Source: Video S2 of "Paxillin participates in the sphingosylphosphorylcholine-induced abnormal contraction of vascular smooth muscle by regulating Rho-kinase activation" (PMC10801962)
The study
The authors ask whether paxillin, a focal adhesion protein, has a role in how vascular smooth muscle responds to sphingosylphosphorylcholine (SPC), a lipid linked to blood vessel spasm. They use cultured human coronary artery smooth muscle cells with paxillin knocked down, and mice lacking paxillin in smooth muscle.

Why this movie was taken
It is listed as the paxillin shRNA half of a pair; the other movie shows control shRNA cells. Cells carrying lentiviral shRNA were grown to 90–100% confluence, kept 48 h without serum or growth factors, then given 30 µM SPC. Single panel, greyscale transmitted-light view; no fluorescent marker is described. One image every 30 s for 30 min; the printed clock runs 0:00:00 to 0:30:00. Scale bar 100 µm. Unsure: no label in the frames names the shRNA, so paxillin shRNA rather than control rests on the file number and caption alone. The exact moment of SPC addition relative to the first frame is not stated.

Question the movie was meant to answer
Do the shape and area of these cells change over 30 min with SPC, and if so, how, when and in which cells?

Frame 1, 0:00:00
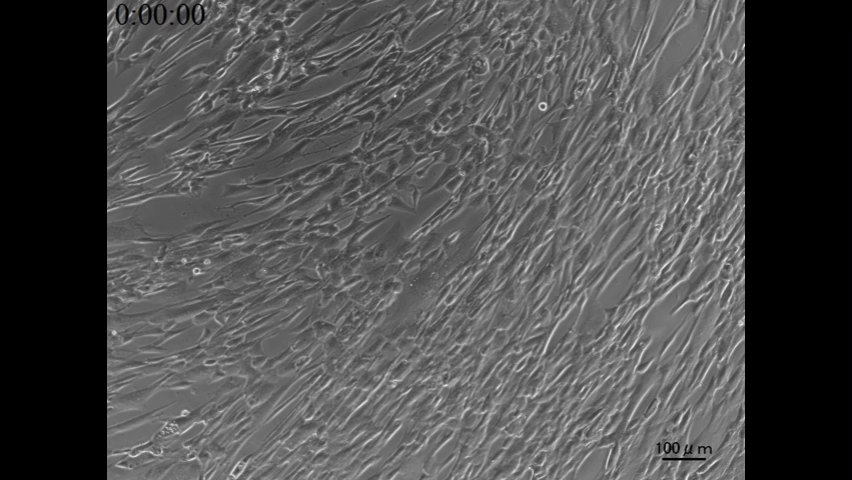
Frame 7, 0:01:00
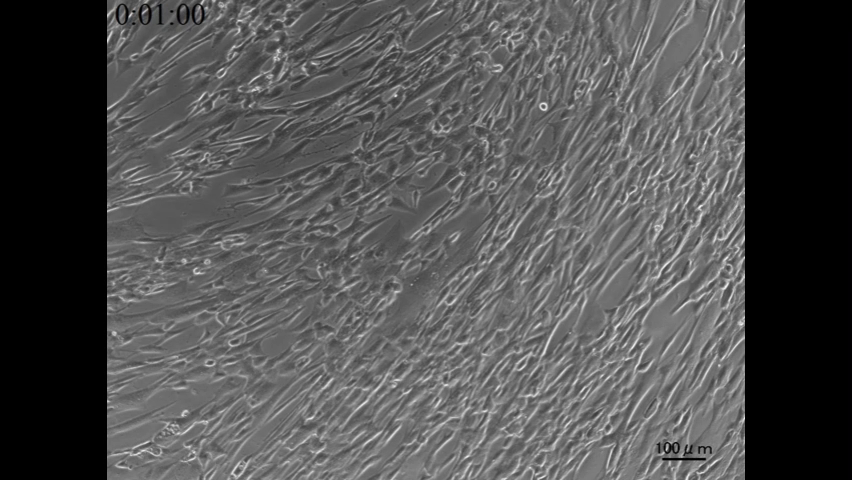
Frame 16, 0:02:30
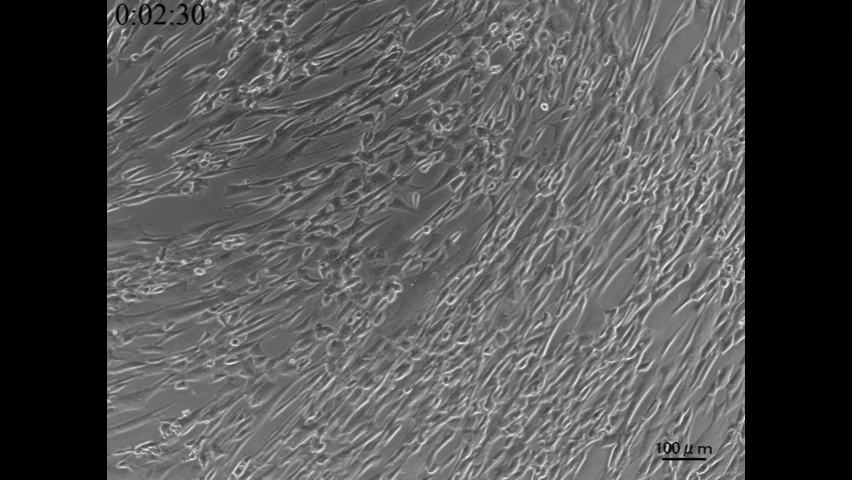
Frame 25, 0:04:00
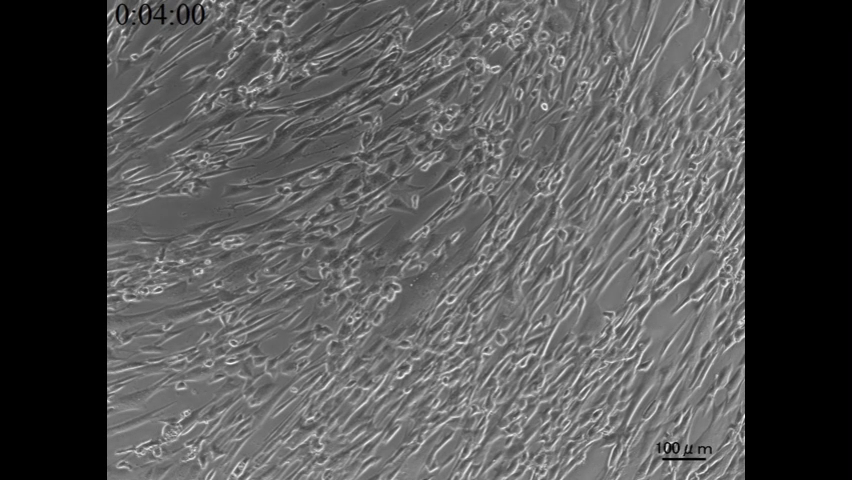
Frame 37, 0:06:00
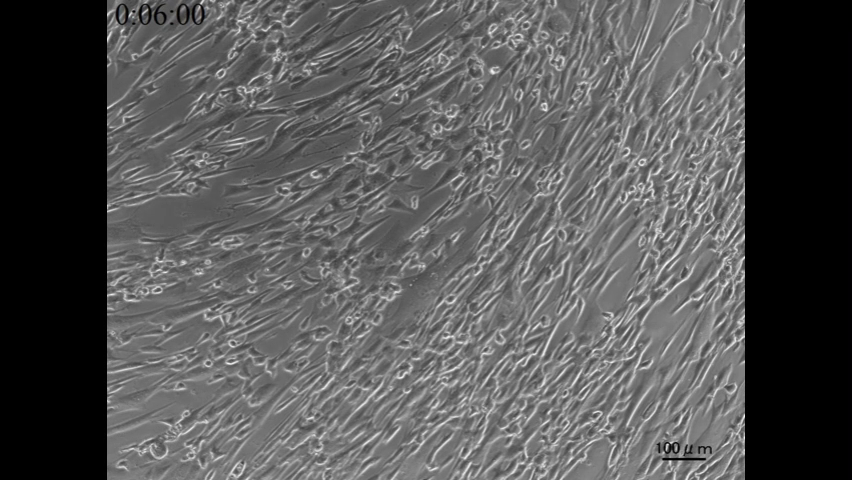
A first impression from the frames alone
Early and dense contraction sits where two aligned cell streams meet, suggesting that orientational order predicts which cells give way. Seen: at 0:00:00 the left-hand spindles run at a shallow angle and the right-hand spindles run more steeply. The short, polygonal cells lie mainly in the bend between them. Much of the early rounding and the main central gap occur in this zone, while well-aligned streams mostly hold. Other work on aligned cell layers shows that misaligned regions and nematic defects concentrate stress. Inference: local disorder could set where SPC-driven force exceeds adhesion, so cell packing may matter as much as knockdown level. Short cells may instead simply be a different cell state. Responders in the lower left and at the right-hand gaps show that the bend is not the only site.

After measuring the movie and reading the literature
Rounding cells cluster where aligned streams bend
In one film of paxillin-depleted muscle cells given a spasm-causing lipid, about half of the rounded cells (40 of 84 at 10 min) lie in the quarter of the field where cell direction turns most, but the one control film does not show this (28 of 134), and whether cell arrangement causes it was not tested.

Three things speak against the claim. The rounding pattern is absent from the only other field, control cells: 28 of 134 ring cells lie in the quarter with the steepest turning at 10 min, as chance gives, although a planted enrichment was always found. Gap opening is not concentrated in the bend of this movie (58 of 201 new gap pixels, p 0.29). And cell length, the control the reader asked for, could be measured only by proxy.

What is seen: cell axes turn smoothly, without a topological defect, from shallow at left to steep at right. In the knockdown field 25 of 58 ring cells at 5 min and 40 of 84 at 10 min lie in the bend quarter, more than shifted or flipped maps give (p 0.009 and 0.002), and cells that newly become rings show the same (32 of 69 at 10 min). Earlier timing in the bend is not established (p 0.13). More than half of the ring cells lie elsewhere. The central clearing exists at time zero and makes about half of its growth by 10 min, much like the upper right gap; its last step is one cell pulling back at 17 to 18 min.

Does order predict response beyond cell shape? The tests disagree. In a point-wise model of ring onset, local coherency keeps its effect and gradient, order and misalignment do not (99 events); early image change agrees. Yet after stratifying by regional coherency the bend keeps a rate ratio of 1.73 at 10 min (p 0.006), not significant at 5 min. In both movies low initial order also weakly predicts total image change at 29 min (-0.26 and -0.21) and new gaps after adjustment, though order is partly lowered by smooth texture beside clearings, and raw order alone does not predict gaps here. In control, rings lean towards better ordered areas, and new rings do not favour low coherency, so the simple short-cell account does not generalise either.

My reading is a patch where short shape, loose packing and bending coincide; order is a weak marker. Cause, stress and adhesion are untested, and the claim covers two fields only.

The paper shows both fields in Fig. 1c and areas without position in Fig. 1d. The nearest paper opened models holes at defects in epithelial sheets; no defect is seen here. More fields, single-cell outlines and patterned bends with matched cell shape would decide it.

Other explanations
1) Local order itself biases where cells give way (about 30%). For: adjusted bend rate ratios above; low S predicts total image change at 29 min after coherency, gap distance and texture are removed, in both movies (-0.26, p 0.007; control -0.21, p 0.004), and new gaps at 29 min (-0.21 to -0.29, p 0.007 to 0.053; control -0.30 to -0.34, p under 0.001). Against: no bend enrichment of rounding in control; rings there lean to higher S (r +0.29 at 5 min, +0.46 at 29 min); raw S against new gaps is not significant here (p 0.24 to 0.40 at 29 min); S is also lowered by smooth texture near thin areas, so the gap link may be partly built in. 2) Distance to existing clearings decides gaps (strong for gaps only): r -0.51 to -0.62 here, -0.30 to -0.37 in control at 29 min. This includes the blur of the gap map, so it is an upper bound. 3) Ring detector favours short cells (about 10%): 15/24 at start; but total image change also shows an effect. 4) Mosaic knockdown or a different cell state in the patch (about 10%): no marker; puromycin selection argues against uninfected cells; untestable. 5) Uneven SPC arrival (about 5%): addition point and time not given.

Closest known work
Nearest opened: PMC13469578 (passages), a model in which +1/2 defect pairs concentrate strain and open holes in epithelial sheets, citing MDCK experiments. Same: orientation linked to where a layer opens. Different: no defect here, an agonist acting within minutes, rounding of smooth muscle, gaps mostly beside existing clearings. PMC6820726 (passages): single patterned myoblasts, contractility rises with elongation, so it does not predict more rounding in short cells. PMC9857160 (passages): same cell type and SPC dose, contracting-cell rate, no spatial analysis in the passages read. Abstract only: PMC10112887 (simulated extrusion at defects), PMC9661866 (vascular smooth muscle shape and contractility). Left as new: only a weak association of initial local order with late change and gaps in two fields, and bend-located rounding in one. No paper found testing this in a smooth muscle sheet; the search covers open titles and abstracts only.

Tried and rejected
My first draft said the bend effect was mostly explained by short cells, that gaps do not follow order, and that the central gap was not early. Later tests narrowed all three. First script failed on cropping; a heavier version of the stratified test returned nothing and was rerun smaller. First gradient map included the printed clock; masked from a check. Halo gain is not a clean rounding measure. Many tests were run without multiple-test correction; p values near 0.02 to 0.05 are weak. Single-cell areas were not measured.

